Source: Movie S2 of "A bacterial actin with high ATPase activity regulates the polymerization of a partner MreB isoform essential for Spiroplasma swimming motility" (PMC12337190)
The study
Spiroplasma is a wall-less helical bacterium with five isoforms of the bacterial actin MreB. The authors study one of them, SpeMreB1 of Spiroplasma eriocheiris, and its partner SpeMreB5, with purified proteins and in JCVI-syn3B, a minimal synthetic bacterium (Mycoplasma mycoides) used as a reconstitution system. Earlier work used this system to show which MreB isoforms are needed for swimming.

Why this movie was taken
SpeMreB1 was purified with a solubilization tag, ProteinS (PrS), so the tagged version was also put into cells. These syn3B cells express SpeMreB1 wild type with PrS at its N terminus, together with untagged SpeMreB5 wild type. Single panel, phase contrast, 100x objective, no fluorescent marker. Cells were in buffer with methylcellulose in a tunnel slide; floating cells were washed out and those remaining near the glass were filmed. Real time, 298 frames over about 10 s (roughly 30 per second), clock at top right. Scale bar 5 µm.

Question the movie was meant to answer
What shape do cells expressing PrS-SpeMreB1 and SpeMreB5 have, and how do they behave over 10 s?

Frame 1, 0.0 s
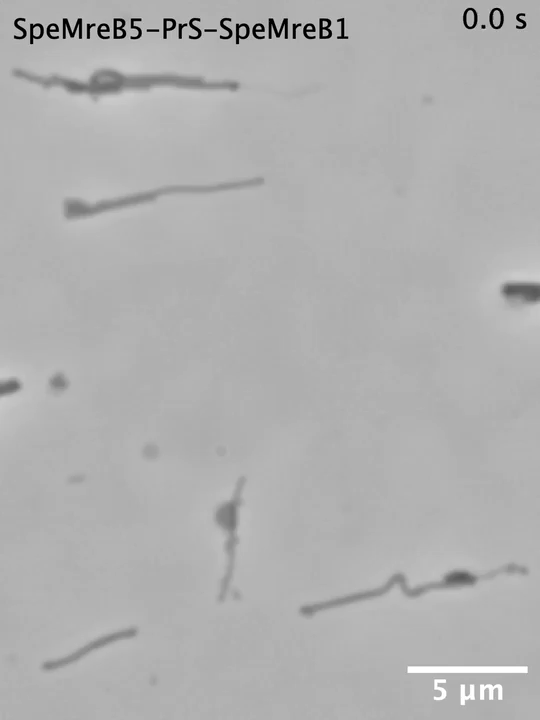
The syn3B cells have been drawn out into filaments, so something is resisting the membrane's tendency to round up. Syn3B has no peptidoglycan wall, and without added MreB it is known to be roughly spherical. Spiroplasma MreBs are actin-like ATPases whose filaments, in the current view, lie along the inner face of the membrane. In earlier syn3B work, MreB5 paired with MreB1 or MreB4 gave helical, swimming cells, whereas MreB5 or MreB1 alone left the shape unchanged (PMC9710875). Here MreB1 carries PrS at its N terminus, so the movie tests whether the pair still shapes and moves the cell despite the tag.

Thin filaments about 4 to 10 µm long are present, but none shows an even helix along its length. The shortest is a gently curved rod, one long cell has a single sharp kink, and the uppermost is a looped tangle that may be more than one cell. Several carry a swollen body at an end or along the filament, perhaps where cytoplasm collects because the cytoskeleton does not constrain the membrane evenly. Smaller beads sit on the sides of the looped cell's free arm and of the upright cell's thin strand. The elongation fits a pair that still assembles, tagged MreB1 included, though flow and adhesion to the glass could also stretch a wall-less cell. A single frame cannot show whether the kink is a moving bend or a fixed one.

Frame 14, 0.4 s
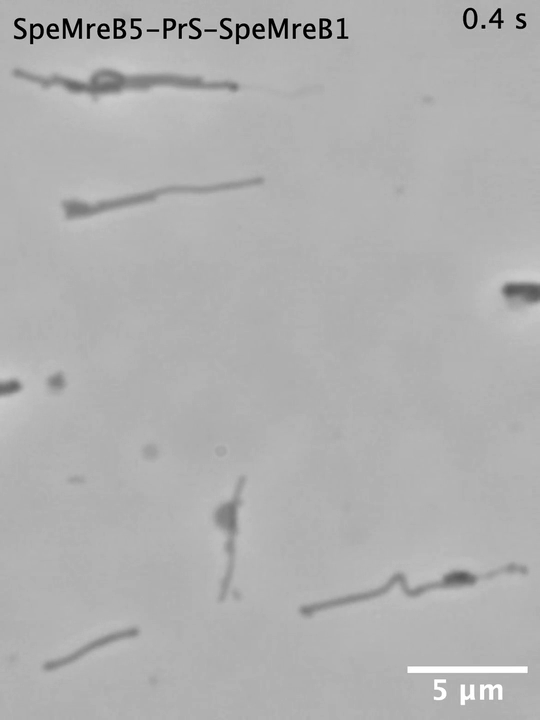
The filaments hold their course over this first 0.4 s, so no bending wave is running along any cell. The sharp kink in the long cell keeps its position and form, with the swollen body still beside it. In swimming Spiroplasma, kinks where the helix switches handedness travel along the body at about 10 µm/s (PMC6244147), so one like that would have crossed several micrometres by now. This kink therefore looks more like a static bend, held by the cytoskeleton or by attachment to the glass, although a slow or intermittent movement is not excluded.

The upright cell does show movement. A small bead on one side of its thin strand slides about 0.7 µm within roughly 0.3 s and comes to rest against the swollen body, while a second bead on the opposite side stays put and the strand itself does not bend. A bleb or small vesicle held in fluid membrane could travel like this, probably by thermal motion, without any force from MreB. The looped cell's tip also dips by about 0.1 µm. The curved rod and the round body near the field edge shift by no more than that, so the MreBs so far appear to maintain elongated shape without propelling the cells.

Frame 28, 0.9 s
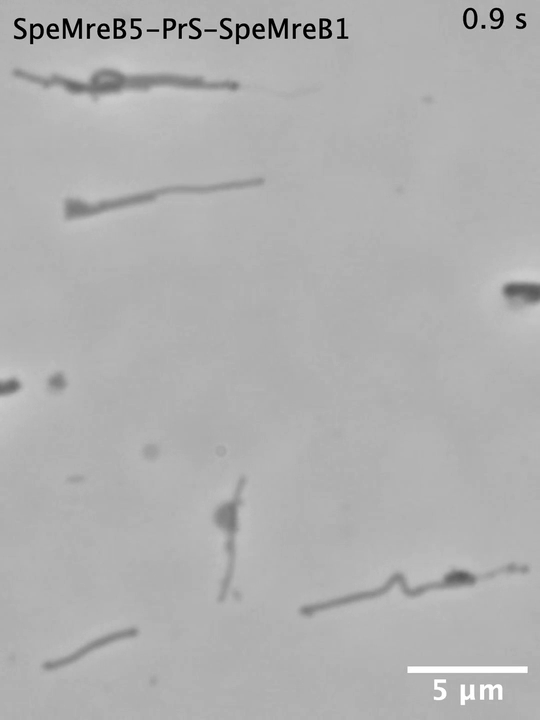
The cells still neither swim nor bend, and the sharp kink has now stayed within about 0.1 µm of its starting place for 0.9 s. A travelling handedness switch at the speed known from Spiroplasma would have covered this cell's length in that time, so the static-bend reading is stronger.

The bead that slid along the upright cell now rests against the swollen body without merging into it. If it were an open bulge of the same tube, it might be expected to drain into the larger body, so an attached vesicle or a bleb with a narrow neck is more likely. The looped cell's tip returns to its former line at about 0.7 s, and a tiny faint rod tilts and returns, both probably by thermal motion. The faint thread beyond that tip keeps its shape. The thicker filaments barely fluctuate, so they are either stiffened by the MreB cytoskeleton or stuck to the glass. Washing kept only cells near the glass, so adhesion could be hiding weak force generation, though an active cell held at a few points might still be expected to flex between them.

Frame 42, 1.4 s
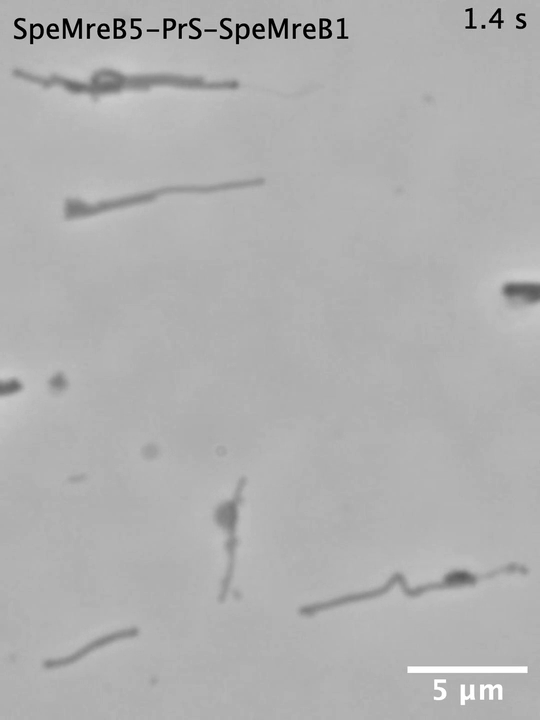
The cells again hold their position and course, with no swimming and no bend travelling along a filament, so 1.4 s have passed without visible MreB-driven motion. The side bead on the upright cell reverses: between about 0.9 and 1.3 s it leaves the swollen body and slides roughly 0.65 µm back along the strand, close to where it began, next to the bead on the opposite side. This return without a net direction fits thermal wandering along the membrane better than transport.

The large swollen bodies stay steady, neither growing nor sliding along their filaments. In a wall-less cell, membrane tension would tend to drive cytoplasm from a thin tube into a wider swelling and shorten the tube. That thin and swollen parts coexist unchanged suggests the thin parts are braced, probably by MreB filaments under the membrane. Attachment to the glass could also hold them out, and such draining might be too slow to see in half a second, so this supports a scaffold without proving one.

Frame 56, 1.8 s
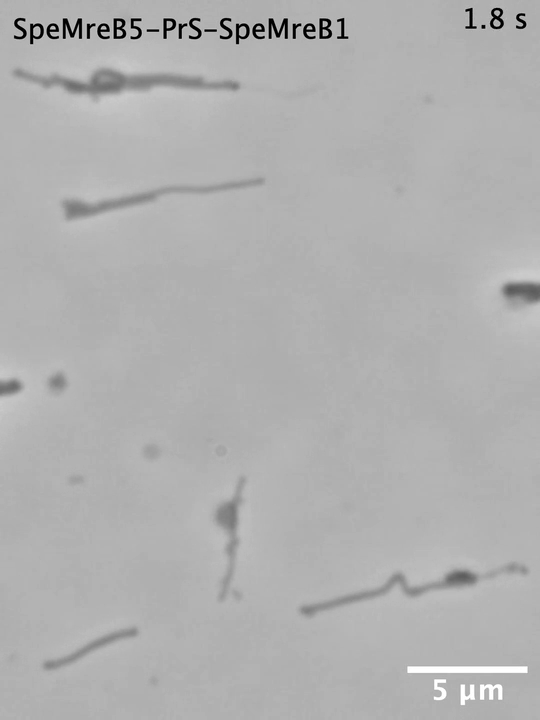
The cells remain in place: no filament swims, twists or passes a bend along its length, and the kink and large swollen bodies keep their places through 1.8 s. On the upright cell the two side beads again move separately: one rests, while the one on the opposite side shifts about 0.15 µm away from the swollen body soon after 1.4 s. Swellings that spanned the whole tube could not sit side by side like this, so each is a lateral bleb or attached vesicle.

Shape and propulsion therefore appear uncoupled in these cells so far. MreB filaments could brace a thin tube simply by lining the membrane, whereas swimming probably also needs the two isoforms to change the cell's helicity in a coordinated way. PrS on MreB1 might hinder that second step. Purified PrS-MreB1 is reported still to act on polymerized MreB5 (PMC13310574), so a complete loss of contact is less likely than a fault in assembly or timing. Low expression, poor energy supply or adhesion to the glass could give the same stillness, and without an untagged control in view the movie cannot assign the cause to the tag.

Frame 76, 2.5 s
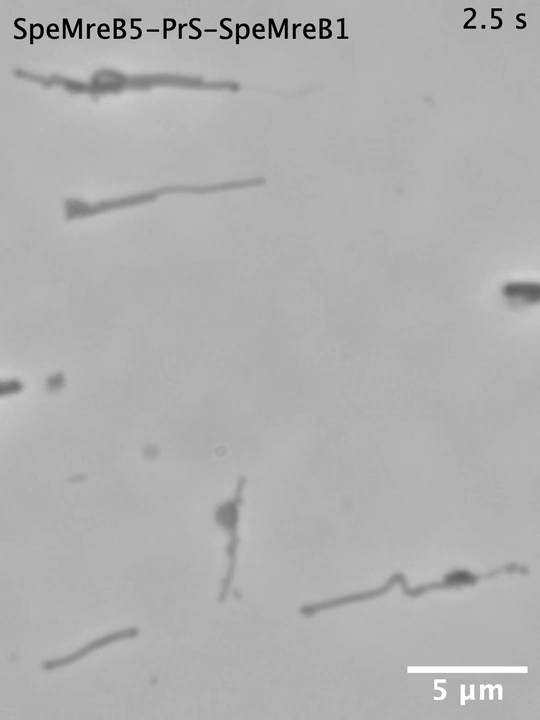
The cells still show no MreB-driven movement at 2.5 s: the kink, the looped cell and the swollen bodies keep their form and place, and no filament gains or loses a bend. The small round body and the tiny faint rod rock by about 0.1 µm, and the straight cell's frayed end shifts about as little. None shows a repeated stroke.

The stillness itself now points more towards attachment. A free rod about 4 µm long, like the short curved cell, would be expected to turn visibly by thermal motion over 2.5 s, even if methylcellulose slowed it considerably, yet this cell keeps its orientation. Even the small bodies rock in place without wandering off, as if tethered. Most of these cells are therefore probably stuck to the glass, so the lack of swimming alone says little about MreB activity. The absence of flexing is more informative, but only if the cells are not held along their whole length.

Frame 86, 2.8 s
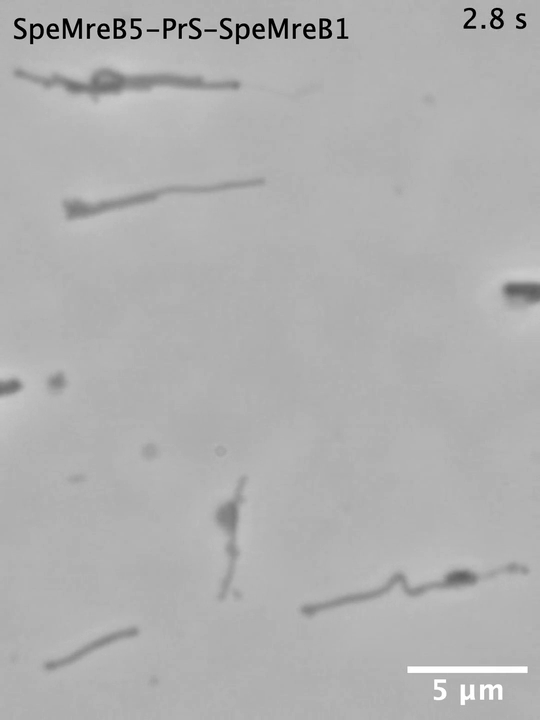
The cells again neither swim nor flex along their length up to 2.8 s. The kinked cell, the curved rod and the large swollen bodies keep their form and place, which still fits tubes that are braced by MreB, held by the glass, or both. The small side bead on the upright cell, at rest for over a second, slides about 0.45 µm away from the swollen body within roughly 0.2 s near 2.6 s, passing the bead on the opposite side. Rest followed by a quick slide suggests a bead that catches and releases on the strand.

The tiny faint rod also tilts by very roughly 30° at about 2.6 s and swings back within about 0.1 s. A single irregular swing like this, with no repeated stroke, is probably thermal. It also shows that methylcellulose has not frozen small bodies in place. Thermal turning slows steeply with length, so the long filaments should turn far less. Even so, scaling from this swing, a free 4 µm rod would probably have turned by ten degrees or so by now. The curved rod has not, so attachment remains the likelier reason for its stillness, though the estimate is rough.

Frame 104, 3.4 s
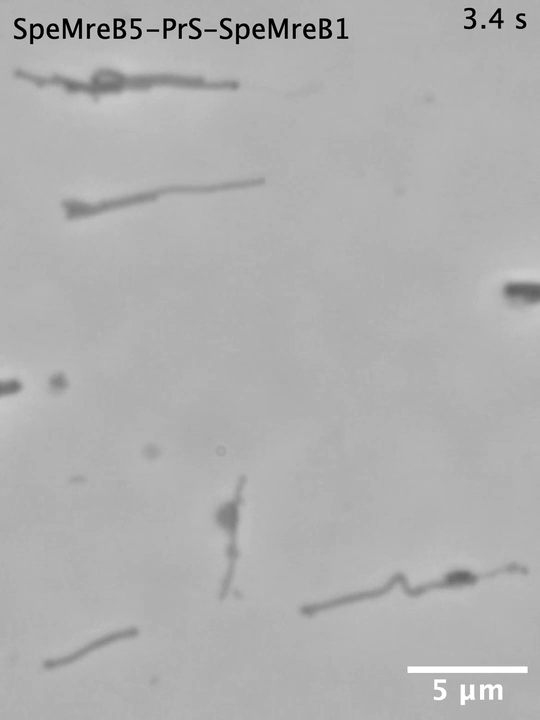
A small bead on the looped cell's free arm, on the side away from the faint thread, starts to slide. After three seconds at rest about 1 µm from the arm's end, it moves roughly 0.3 µm toward that end from about 3.15 s. It travels as a discrete lump on one side of an arm whose outline otherwise holds, at about 1 µm/s in this burst. A handedness switch in Spiroplasma runs about ten times faster and turns the body on either side (PMC6244147, PMC8432965), so a bleb or attached vesicle gliding along the membrane is more likely than an MreB-driven bend.

Elsewhere no cell makes a swimming stroke or passes a bend along its length up to 3.4 s. The kink, the curved rod and the large swollen bodies are unchanged, and the small round body only jiggles by about 0.1 µm. The looped cell's faint thread keeps its shallow sag while losing some contrast as the field slips slightly out of focus. A soft, free membrane tube should have fluctuated visibly, so the thread too is probably held on the glass or under tension.

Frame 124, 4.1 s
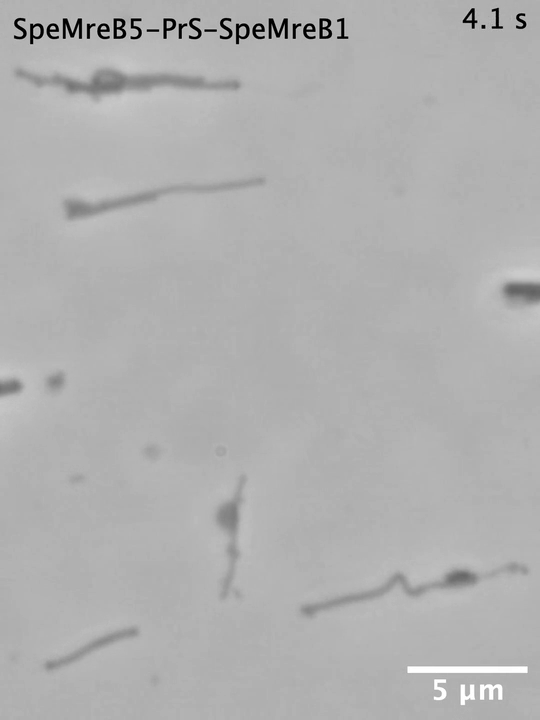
The bead on the looped cell's arm moves on toward the free end and then slips back. It gains nearly 0.2 µm by about 3.8 s and returns by roughly 0.1 µm before 4.1 s, so it wanders without committing to one direction, as a thermally driven bead would. No cell swims or passes a bend along its length, and the curved rod keeps its orientation. The small round body near the field edge shifts by a little over 0.1 µm and changes outline slightly, as if tilting. It shows no regular stroke, so this is probably thermal rocking of a loosely tethered cell or fragment.

The kink's persistence also says something about mechanics. Tension in a bare, free membrane tube would be expected to pull out so sharp a bend, yet this one, roughly 1 µm across, has neither relaxed nor spread. Something must be holding it: MreB filaments set in a bent arrangement, adhesion to the glass on either side, or both. If MreB holds it, the cytoskeleton can fix local curvature here without converting it into a moving handedness switch. Phase contrast cannot show the filaments, so that remains a guess.

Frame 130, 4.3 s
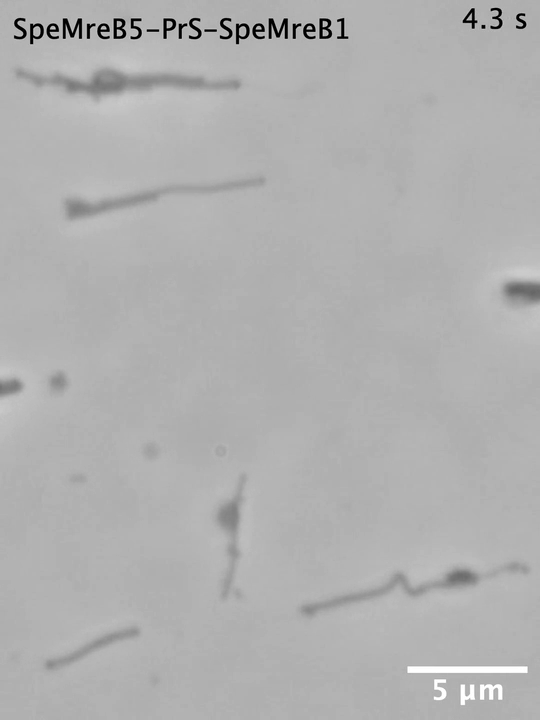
The cells remain static through 4.3 s: no filament swims or passes a bend, and the kink and curved rod are unchanged. Only the small round body near the field edge shifts, by a little over 0.1 µm, continuing the irregular rocking seen before and probably thermal.

The upright cell offers a clue to how it is built. Its swollen body bulges to one side, while the thin filament appears to run almost straight along the other side and continue beyond it. If this is one cell, a continuous MreB bundle may run under the membrane on that side, keeping the filament's line while the unsupported membrane balloons away from it. In Spiroplasma, the cytoskeleton is likewise known to form a ribbon along one side of the cell. Here, a rounded cell lying against a separate filament would look the same, and phase contrast cannot tell them apart.

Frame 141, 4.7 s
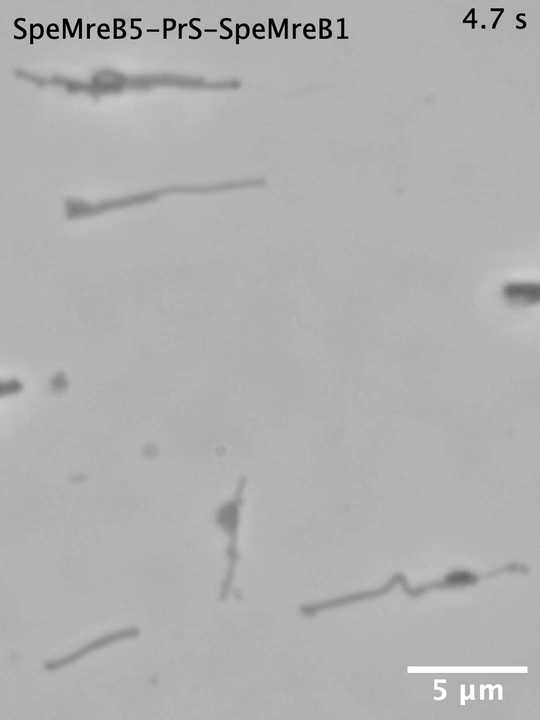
The cells do not visibly change course up to 4.7 s: no filament swims, flexes or passes a bend, and the kink, curved rod and large swollen bodies hold their places while the field passes briefly through softer focus. The bead on the looped cell's arm moves by about 0.1 µm each way without net progress, and the small round body still only jiggles, both probably thermally. Nearly half the movie has now passed without a stroke, so very infrequent bursts of movement are the main kind of motility left to exclude, apart from activity masked by attachment.

The straight cell keeps a step in thickness near its middle, with a thicker half ending at the blunt, frayed end and a thinner half beyond. One cell could look like this if its cytoplasm or MreB filaments were unevenly distributed. Two filaments of unequal length lying side by side are as likely, and would also explain the frayed end as two tips. In that case, the filament's full length would overstate how far MreB elongates a single cell.

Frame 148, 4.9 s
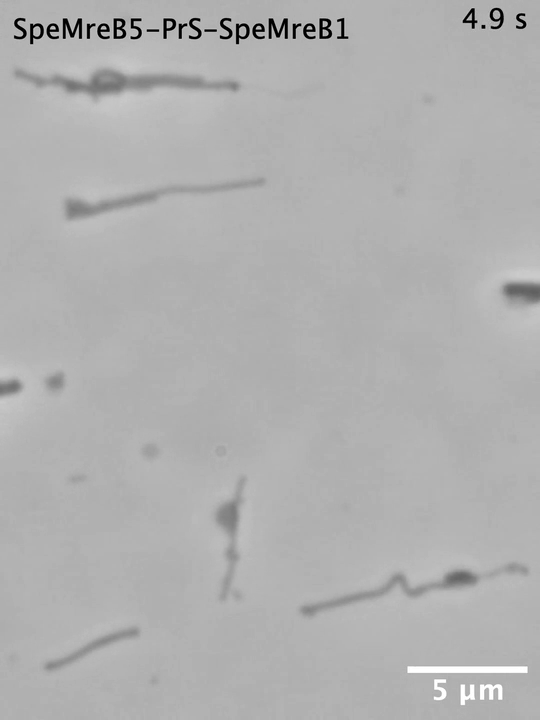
The cells still neither swim nor pass a bend along a filament up to 4.9 s, and the kink, curved rod and large swollen bodies are unchanged. The small round body near the field edge makes its largest shift of the recent intervals, nearly 0.2 µm toward the neighbouring cell over 0.2 s. A free body of this size could move that far thermally even in a medium roughly ten times as viscous as water. Over nearly 5 s, however, it would be expected to wander much further than it has, so a loose tether remains likely, perhaps a thin membrane strand too fine to see.

The side beads drift as before: the one on the looped cell's arm slips back inward by about 0.1 µm and returns, and one on the upright cell creeps about 0.1 µm away from the swollen body. The looped cell's opposite tip dips by roughly 0.1 µm, but the thread beyond it keeps its sag and the filament behind stays still. A dip confined to the tip looks like rocking of a terminal knob and gives no sign of MreB-driven beating.

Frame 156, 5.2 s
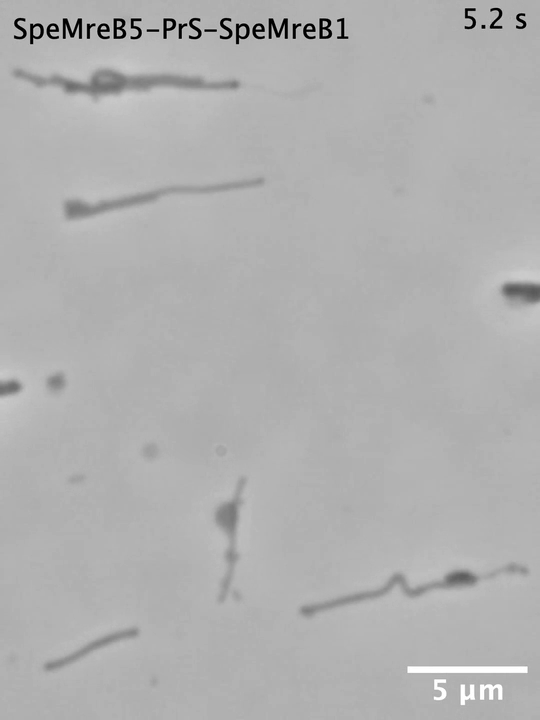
The cells show no visible change up to 5.2 s: none swims, flexes or passes a bend, and the small round body near the field edge, which had shifted toward its neighbour, now moves by less than about 0.1 µm. That earlier shift was not the start of directed movement, which fits thermal rocking on a tether.

The kinked cell also argues against rolling. When a handedness switch travels along Spiroplasma, the parts of the body on either side are known to rotate about the long axis. Here the kink keeps its apex on the same side and its height unchanged, whereas rotation would make it shrink, flip or leave focus. The MreB filaments are therefore producing no detectable twist at the kink. Straight stretches of the filaments could spin unseen because they carry no landmark, and adhesion to the glass could also block rotation, so this does not show that the MreBs are inactive.

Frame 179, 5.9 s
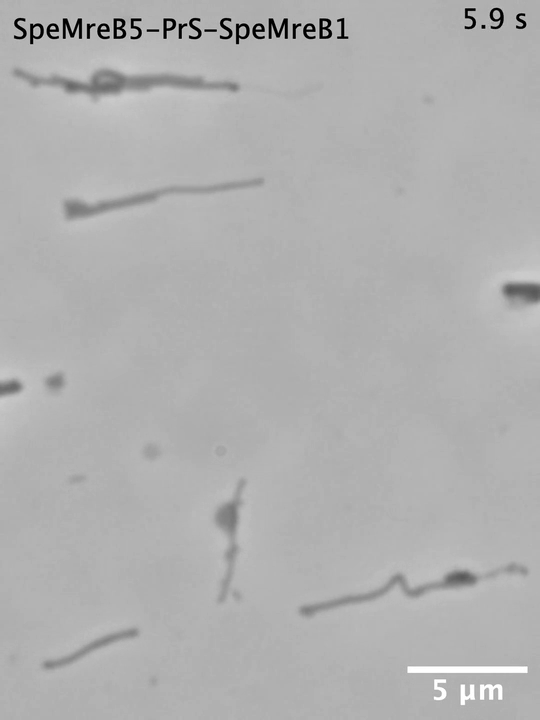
The bead on the looped cell's arm resumes its slide, moving about 0.3 µm toward the free end between 5.2 and 5.9 s in small steps with brief reversals. No cell swims or passes a bend along its length, and the kink, curved rod and large swollen bodies hold their form and place.

The upright cell's strand carries two small beads on opposite sides, and one of them slides about 0.3 µm toward the swollen body from about 5.6 s while the other stays. Their offset gives the pair an oblique look, but the strand on either side stays in line. Bare membrane tubes under tension can break up into rows of beads that slide and merge. Such pearls would swell the tube all round, whereas these lie on one side each, pass one another and do not merge, so active pearling is not evident and blebs or attached vesicles fit better. Their sliding shows that the strand's surface is fluid and not sealed to the glass along both flanks. A cytoskeletal lining inside the tube could keep the strand's line while membrane-bound bodies move over it, but that is a guess.

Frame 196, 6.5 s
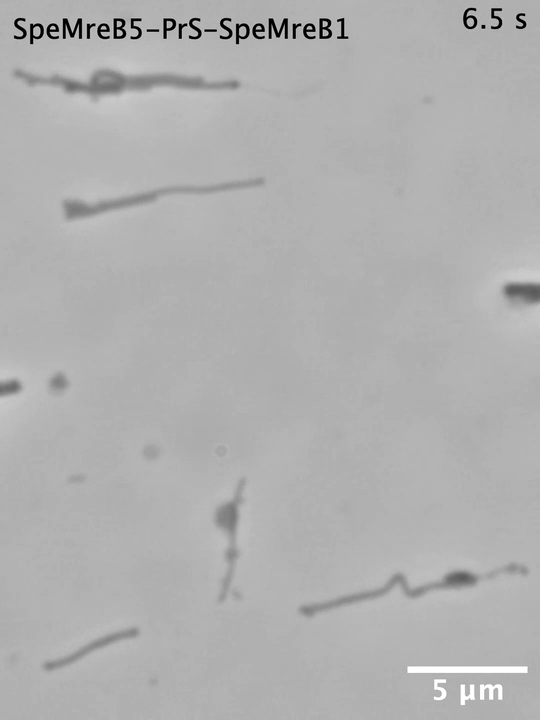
The bead on the looped cell's arm gains another 0.1 µm or so toward the free end by 6.5 s. The cells still neither swim nor pass a bend along their length, and the kink, curved rod and large swollen bodies are unchanged. On the upright cell the side bead that had approached the swollen body slides back by about 0.2 µm, returning beside its opposite partner. The small round body near the field edge also drifts back by about 0.1 µm, away from its neighbour, so it still wanders around one place as a tethered body would.

The filament ends have not visibly advanced or retracted either. The MreBs are therefore not measurably drawing out the cells during filming, and the elongated shape was established beforehand. Slow growth remains possible: an end moving at 10 nm per second would have gained only about 0.07 µm, too little to detect here. MreB subunits could also exchange within a filament without changing the cell's outline, although in motile syn3B cells with MreB4 and MreB5, filament-bound MreB5 did not visibly exchange (PMC13310577).

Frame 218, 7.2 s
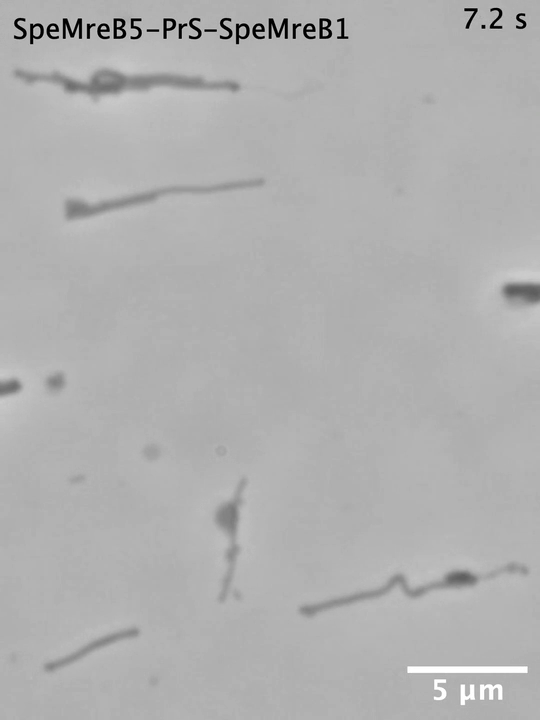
The looped cell's free arm changes shape, the first lasting change in a filament. At about 6.9 s its bent middle stretch shifts sideways by 0.1 to 0.13 µm within about 0.1 s, leaving the arm straighter, and it stays there. The bead has by then slid past that stretch, most of the way to the arm's end. A single quick step followed by rest fits a local attachment letting go, so that tension or stiffness pulls the arm straight. A propagating MreB bend should instead move along the arm and be followed by others. Part of this arm was therefore pinned at points rather than glued throughout.

The other filaments neither swim nor bend up to 7.2 s. In swimming Spiroplasma, kinks come in pairs about 0.26 s apart, and the waits between pairs are of the order of a second (PMC6244147), so a free cell working at that rate would have shown several by now. Rare bursts are therefore becoming a less likely explanation than an MreB pair that generates little bending, or cells held to the glass. The round body moves back toward its neighbour by just over 0.1 µm, the upright cell's mobile bead slides about 0.2 µm toward the swollen body again, and the looped cell's other tip dips briefly.

